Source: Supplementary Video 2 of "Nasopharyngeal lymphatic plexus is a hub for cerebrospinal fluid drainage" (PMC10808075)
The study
The authors infuse fluorescent tracers into the CSF of anaesthetised Prox1-GFP lymphatic reporter mice, surgically expose lymphatics of the head and neck, and image them to ask which routes CSF takes out of the skull, and how these are regulated and change with age.

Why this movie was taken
It is part of the basic description of the nasopharyngeal region in Prox1-GFP mice. Green is PROX1-GFP, which marks lymphatic endothelium and is strongest at lymphatic valves. Red is TMR-dextran (10 kDa in the main experiments), infused into the cisterna magna at 1 µl per min for 3 min; the skull base can also give red background. Imaging is about 30 min after infusion, with a fluorescence stereo zoom microscope. The methods describe cutting the abdominal aorta, removing the lower jaw and peeling off the soft palate, then imaging within 5 min. Single two-colour panel, scale bar 1 mm. Frame interval and exact viewing side are not stated. The last frame is mostly grey, possibly a file artefact.

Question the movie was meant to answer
Where is the CSF tracer relative to the exposed lymphatics, and does its distribution change during filming?

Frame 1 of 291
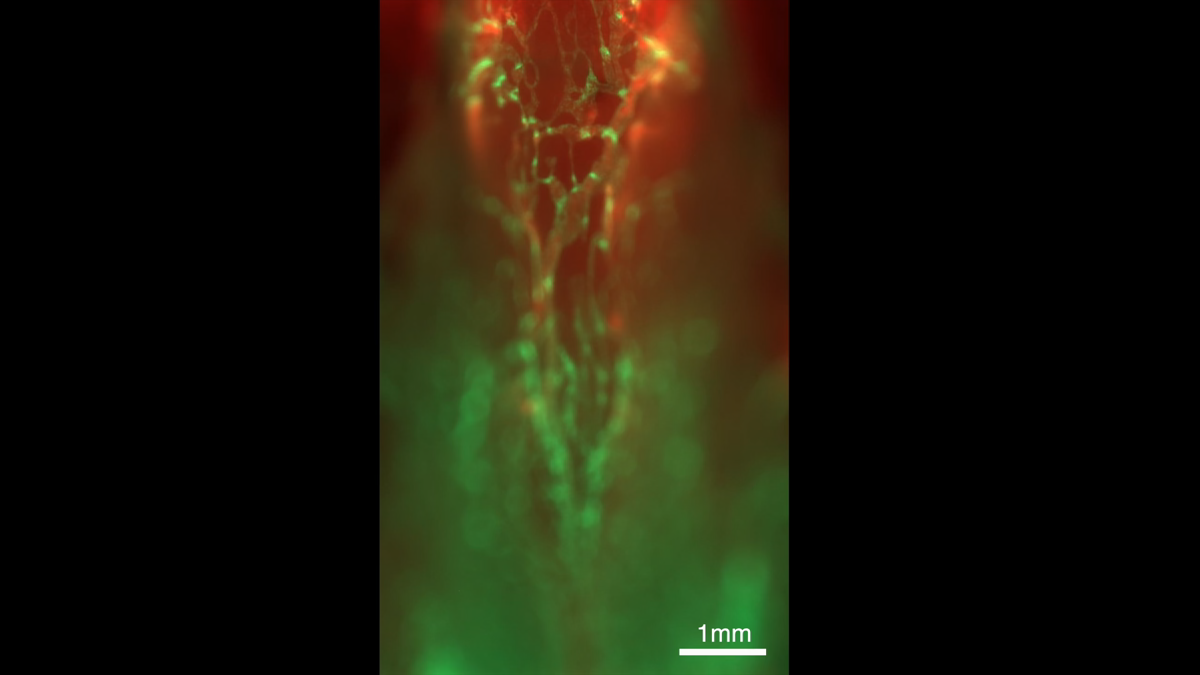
The movie shows the lymphatic bed of the mouse nasopharynx, a likely route for CSF out of the skull. Lymphatic endothelial cells carry PROX1-GFP, brightest where they form valves. In general, small lymphatics take up fluid and pass it to larger vessels, whose valves favour one-way flow. In other work, CSF leaving around the olfactory nerves and skull base reaches such vessels and drains to the deep cervical nodes. TMR-dextran, infused into the cisterna magna about 30 minutes earlier, tests whether CSF solute has arrived here and whether it moves.

The network is already laid out in two parts: a fine mesh of thin, looping vessels studded with bright valve-like spots, leading into a few wider, roughly parallel, beaded trunks that draw together at the far end. Tracer has already reached this region. It is strongest at the two lateral margins of the mesh and follows several wider vessels, overlapping PROX1-GFP there, which suggests dextran inside lymphatics. The signal fades along the trunks, though these lie out of focus, so the fall may be partly optical, and the diffuse tracer-channel haze may be skull base background. With the aorta cut, blood perfusion has probably stopped, so any movement may be residual lymph flow. One frame cannot show direction.

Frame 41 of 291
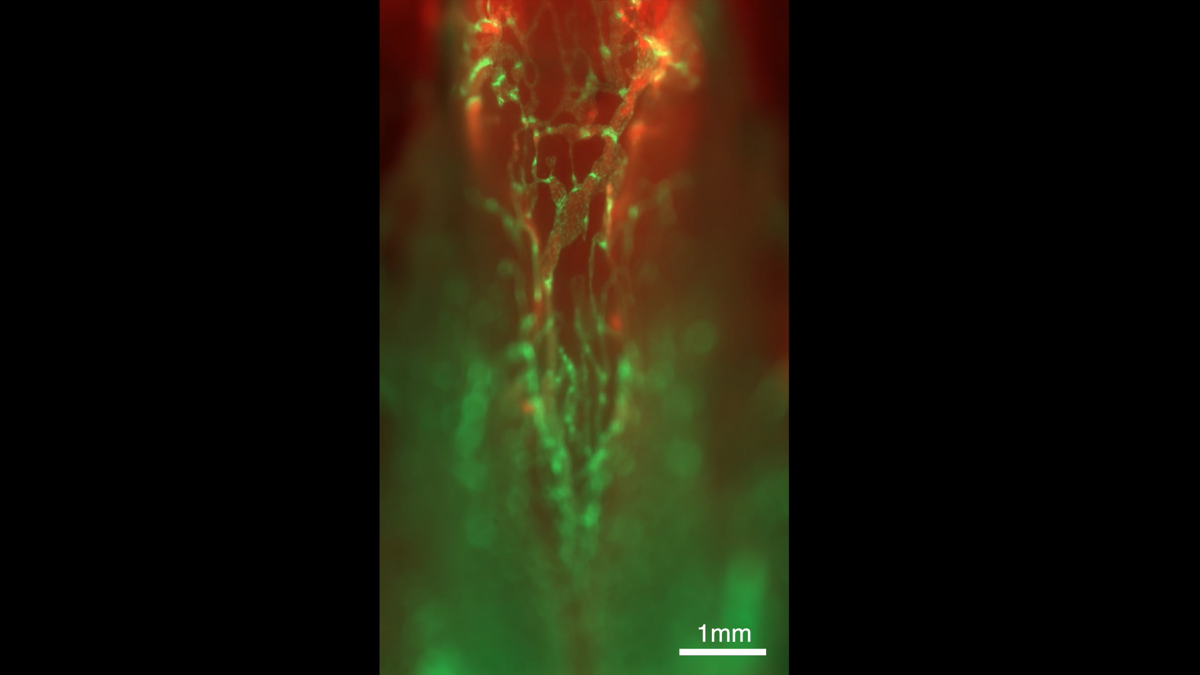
The lymphatics do not visibly change, and the frames probably follow depth rather than time. The focal plane advances in small steps, each held for about four or five frames, with no drift, so this stillness cannot show whether lymph is moving. Dextran stays at the two lateral margins and in discrete patches along the trunks; vessels that seem to appear or brighten have come into focus, not grown or filled.

The new plane reveals a broad, irregular lymphatic, up to about 0.3 mm wide, running obliquely from one tracer-rich margin across the midline region into a trunk on the other side. Its wall is finely speckled with PROX1-GFP, probably individual endothelial cells or their nuclei, with brighter, valve-like spots at some junctions. Dextran overlaps its upper part, so it is a plausible collecting path from margin to trunk, though direction remains unproven. A straight, narrow vessel beside it, on the side of that margin, holds a much denser column of dextran, so tracer probably leaves the margin by more than one path.

Farther along, PROX1-GFP beads sharpen into rows, consistent with closely spaced valves, without a matching rise in tracer. That weakly favours a real fall in dextran there, but these trunks are still not fully focused.

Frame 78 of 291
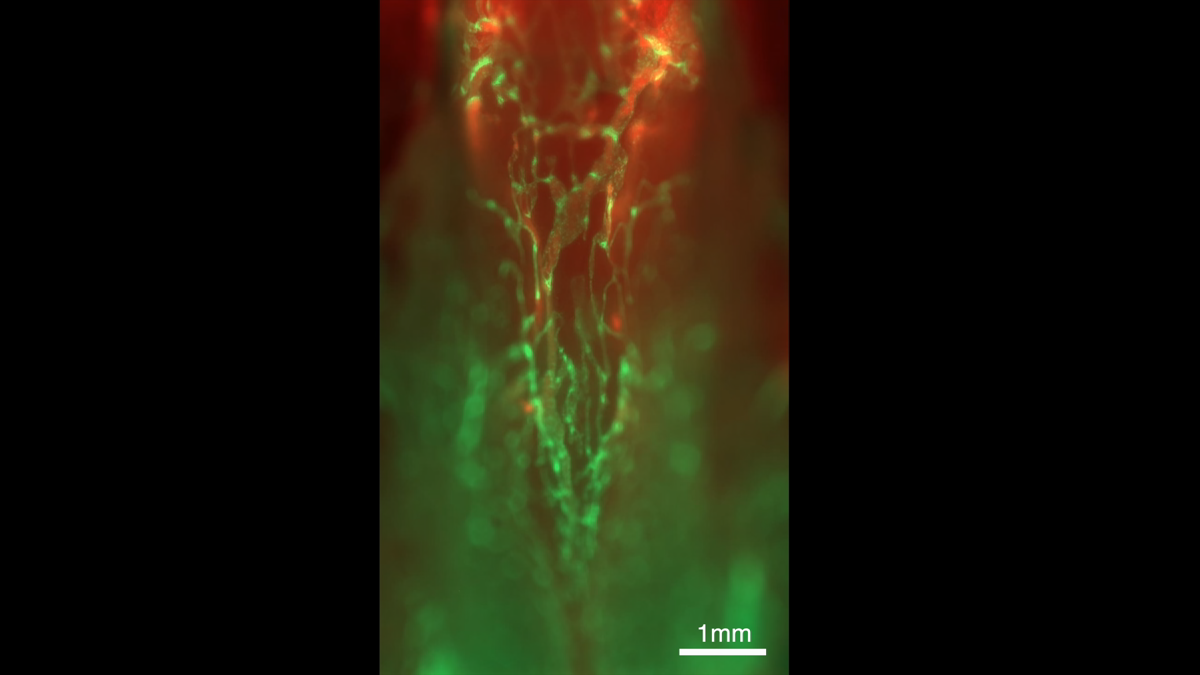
The lymphatics keep the same dextran pattern as focus steps from the mesh toward the converging trunks, so this depth-like sequence again cannot test transport. Steady calibre says little about pumping too: in other work this plexus has short lymphangions, unusual valves and no smooth-muscle coat, unlike the contractile collectors downstream (PMC13669845).

Two V-shaped, PROX1-GFP-rich structures sharpen in tracer-bearing vessels, one where the oblique vessel narrows and one in a narrower vessel beside it. Both tips point toward the convergence. Lymphatic valve leaflets generally form a funnel with a slit-like exit (PMC10044971), so if these are valves they favour flow from the tracer-rich end to the trunks. This is anatomy, not observed flow.

The trunk reached by the oblique vessel also receives that narrower vessel from its own side, where dextran is at least as clear, so its tracer need not have crossed the midline. On the other side, the straight vessel's dextran column, about 0.6 mm long, falls by roughly half at a compact PROX1-GFP spot. A valve may hold tracer there, or the vessel may turn out of the plane. Farther along, the trunks carry a fainter tint.

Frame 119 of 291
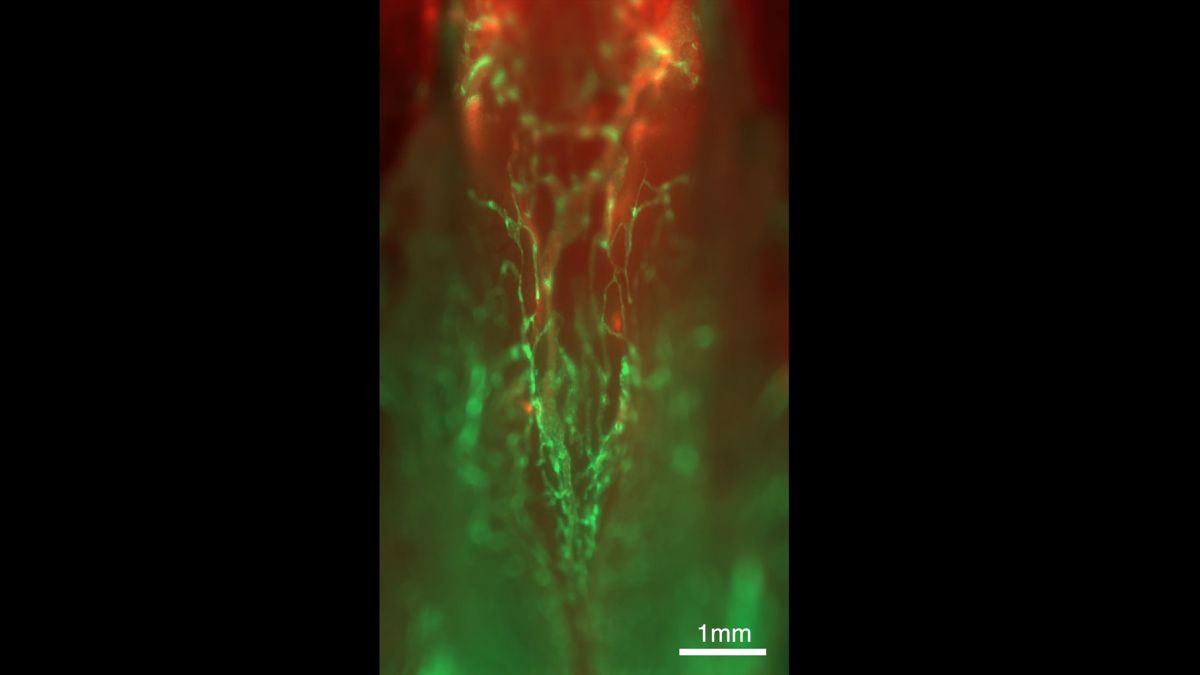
The lymphatics keep dextran in the same margins and isolated patches while focus leaves the oblique vessel and settles on the flank branches and converging trunks. As each image is another depth, the absence of an advancing front or calibre change does not show that lymph is still.

This plane shows how the trunks are built. On one side, a broad lymphatic with a speckled PROX1-GFP wall runs beside a chain of brighter, valve-like segments. It lies in line with the oblique vessel through a tracer-tinted stretch, so the two are probably one continuous path from margin to trunk. Slender flank branches also join the trunks.

Some bright spots now resolve into short, crooked branches and links, so PROX1-GFP brightness alone overcounts valves even in a plexus known for short lymphangions. With the trunks largely sharp, dextran is weaker than in the vessels that feed them and all but absent near the convergence, so defocus is a poor explanation for the drop. Dilution, poor filling, retention behind valves or lymph stalled after blood flow stopped all remain possible.

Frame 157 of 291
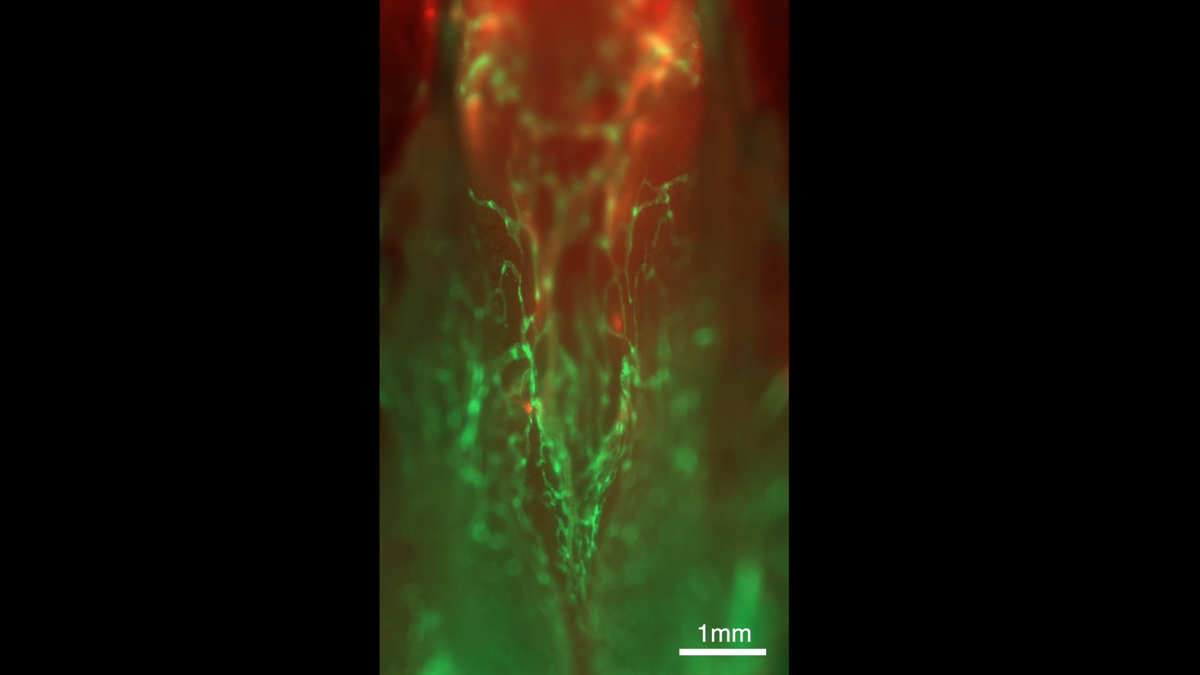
The lymphatics show the same dextran distribution at another depth: the margins stay tracer-rich and the two isolated patches beside the trunks, each about 0.1 mm across, keep their places. Neither transport nor contraction can be judged from a changing focal plane, and the curved flank branches now appearing on both sides were already there.

This plane separates the layers of the bed. The broad, speckled lymphatic softens while the narrow, knobbly chain beside it stays sharp, so these are probably distinct vessels at slightly different depths. On the opposite side, what I called a row of beads resolves into fine strands running lengthwise. It may be a bundle of narrow lymphatics or the patchy PROX1-GFP wall of one wider vessel, so "trunk" may be too simple. A paired bright spot in its upper part could be a two-leaflet valve.

Dextran tints that side just before the paired spot and is much weaker beyond it, with little evident where the two sides converge despite sharper focus. That supports weak onward filling without explaining its cause.

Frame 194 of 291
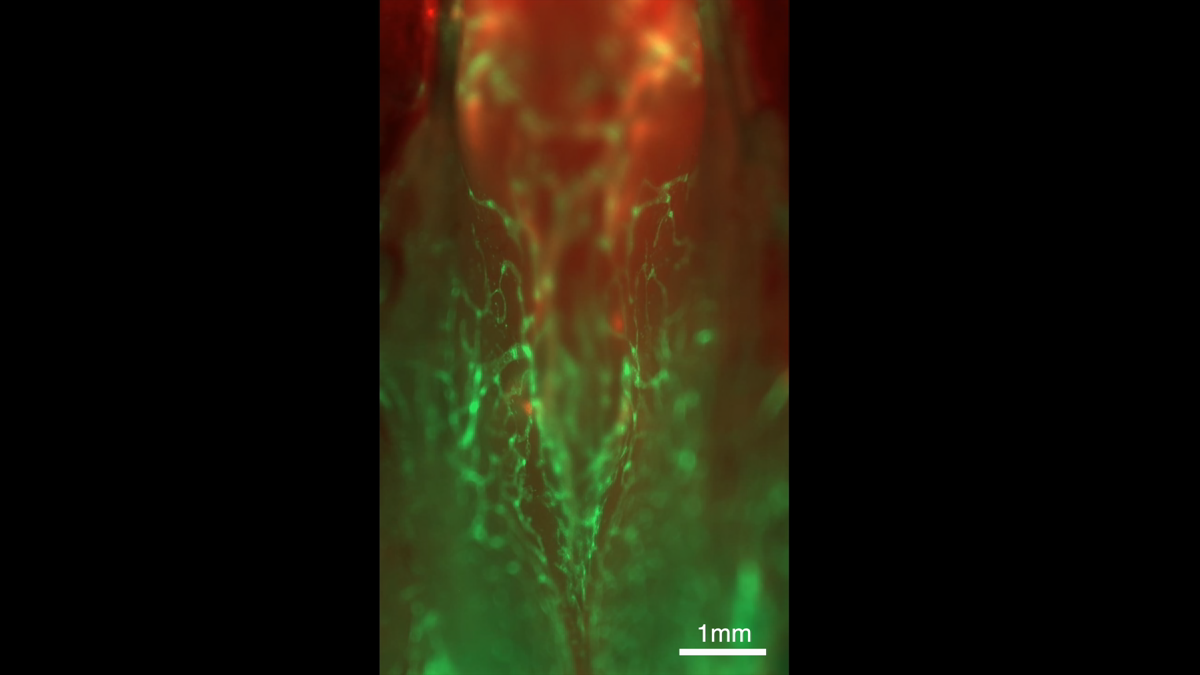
The lymphatics keep dextran in the margins and two isolated patches as focus reaches another layer; this tells us about depth, not about transport or pumping. A peripheral plexus of narrow, looping lymphatics sharpens along both flanks while the broad central vessels soften.

This layer helps settle the previous note's uncertainty. On the side with the paired spot, fine strands stay sharp while the wider, faintly dextran-tinted vessel beside them blurs, so narrow lymphatics probably run alongside a broad one at a different depth, mirroring the opposite side.

The flank plexus shows no obvious dextran even in focus, so tracer seems to favour the central vessels. Width is not the whole explanation, because a narrow central vessel carried a dense tracer column earlier. The flank vessels may mainly drain local pharyngeal tissue, although filling too weak to rise above the haze cannot be excluded. An arched branch carries bright PROX1-GFP bands across its width where it meets the knobbly chain, consistent with valves guarding that junction, though no flow shows them working.

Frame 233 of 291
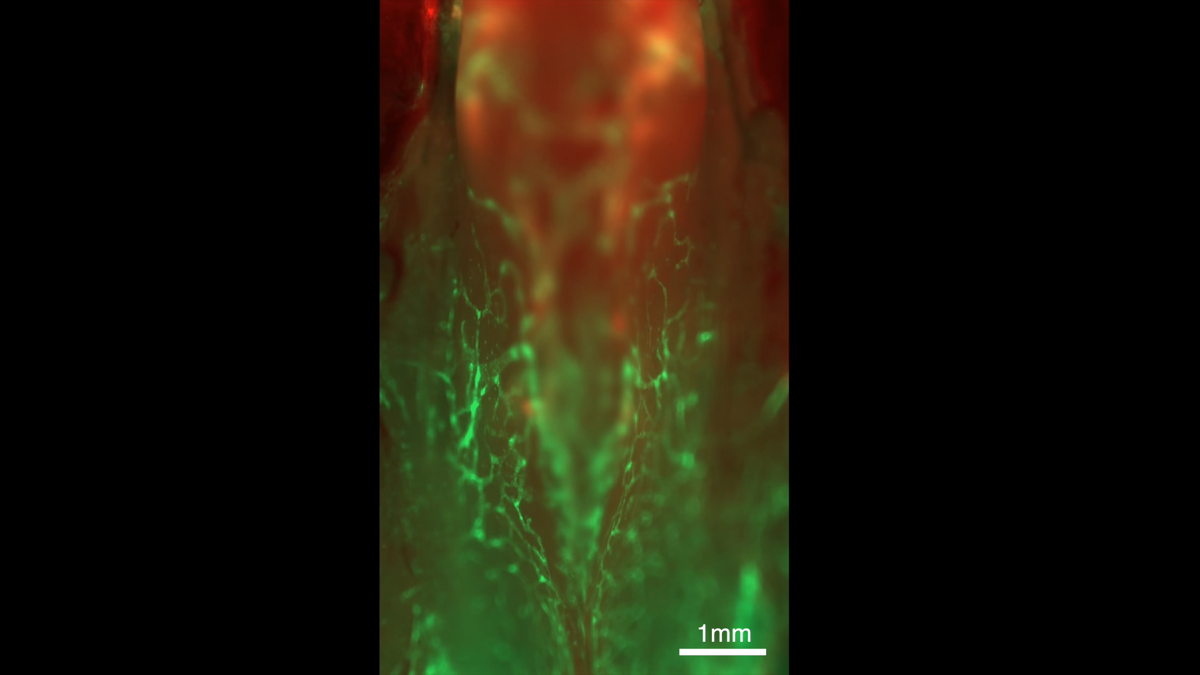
The lymphatics keep dextran at the margins, in the central vessels and in the two isolated patches, which only soften as focus leaves their depth. Focus moves outward on both flanks almost in step while the central vessels blur, so the bed is probably trough-shaped, curving with the pharyngeal wall. This is anatomy read through depth and gives no test of transport or pumping.

The outer plexus proves more varied than the narrow loops I described. One flank holds an irregular lymphatic, about 0.1 mm across at its widest, with intense PROX1-GFP swellings that could be valve-bearing segments or vessel junctions. On the other, paired strands split and rejoin around small gaps, which offers parallel paths for lymph. The arched branch leads toward the bright flank vessel and may connect it to the central system, though the join is not resolved.

Even this wider flank vessel shows no tracer outline in focus, again showing that small calibre does not explain the plexus's lack of dextran. It may drain local tissue instead. Bright PROX1-GFP is an unlikely mask, because the tracer signal does not rise along the vessel at all, though very weak filling would be lost in the haze.

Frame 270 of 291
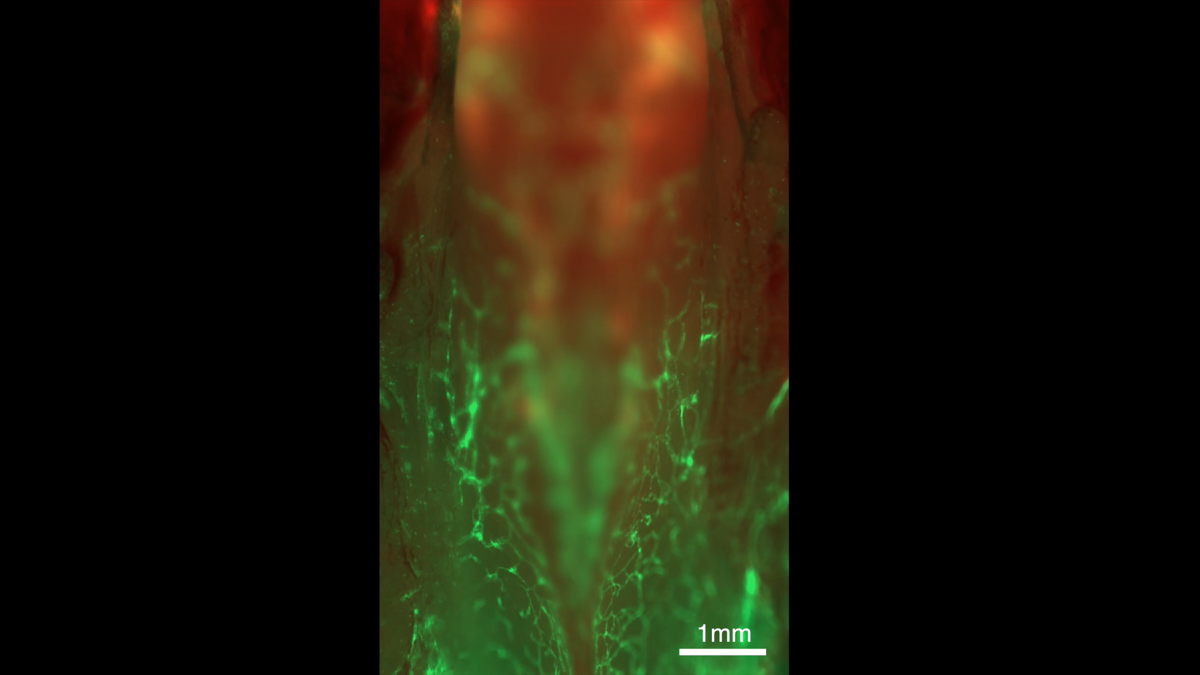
The lymphatics show the same dextran pattern, now seen from focal planes outside the central vessels. The two isolated patches broaden and fade in place, while the total tracer signal around them is unchanged, which is defocus rather than clearance. Focus continues outward on both flanks, fitting the trough shape.

The outer plexus now resolves as a continuous mesh. The paired strands I described on one flank are only its inner edge: beside them, thin lymphatics join into many closed loops, roughly 0.1 to 0.3 mm across, with a similar mesh opposite near the convergence. In other tissues, such loops are typical of lymphatic capillaries, which take up local fluid and usually lack valves, so many bright spots here may be junctions or folded vessel segments. Farther out, a wider looped vessel carries intense PROX1-GFP at its junctions, where valves are more plausible.

None of this newly focused mesh shows dextran following its vessels, strengthening the guess that it mainly serves the pharyngeal wall. Filling well below that of the central vessels could still go unseen.

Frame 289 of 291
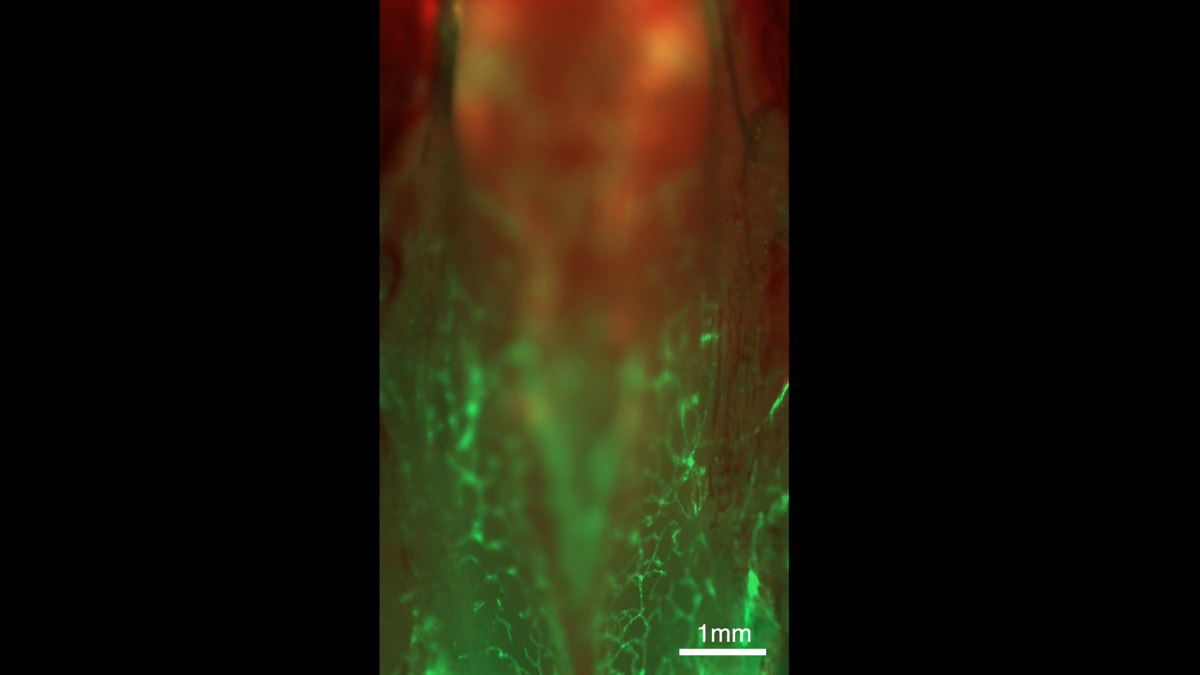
The lymphatics end this interval with dextran still placed at the margins, in central vessels and in the isolated patches, all now heavily defocused. Their stillness again reflects a focal sweep and does not show whether lymph moves. The flanks no longer come into focus in step: one plexus blurs while the other stays partly sharp, so the trough I inferred is asymmetric or the preparation is tilted.

On the sharper flank, slender lymphatics hang in an open loop, roughly 0.5 mm long, below a bright PROX1-GFP junction, and the mesh nearer the convergence includes wider loops than I described. Farther out, a straight PROX1-GFP-rich strand and a compact bright swelling sharpen. They could be valve-bearing collectors or folded vessel wall.

None of these shows obvious dextran. Across the sampled depths, CSF tracer therefore appears mainly at the margins and in central vessels. That fits CSF reaching this bed before filming, but flow direction and rate remain untested.

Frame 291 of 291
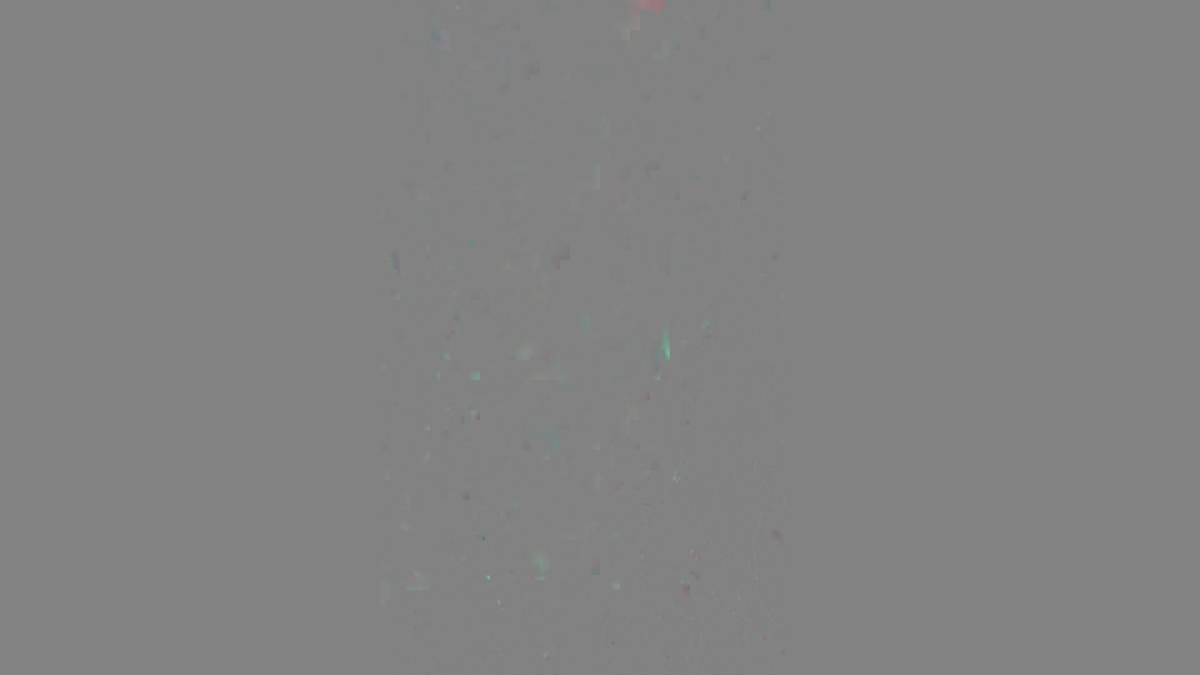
The lymphatics did not visibly change before the recording ends. In the last readable view, PROX1-GFP vessels and dextran sit exactly as in my previous note. The near-uniform grey that follows is a decoding fault, so the sudden loss of both signals is not tracer clearance or loss of the reporter, and its scattered flecks are not vessels.

The biological conclusion therefore rests on the earlier frames. CSF tracer had reached the nasopharyngeal bed before filming and lay mainly at the lateral margins and in central vessels, both broad and narrow. Because focus stepped once through the layers and never returned, the series maps where dextran is and does not test whether it moves; lymph could have been flowing, slow or stalled. The only hint of direction is structural: V-shaped, probable valves pointed from the tracer-rich end toward the converging trunks, in keeping with the known route from the skull base to the cervical nodes.

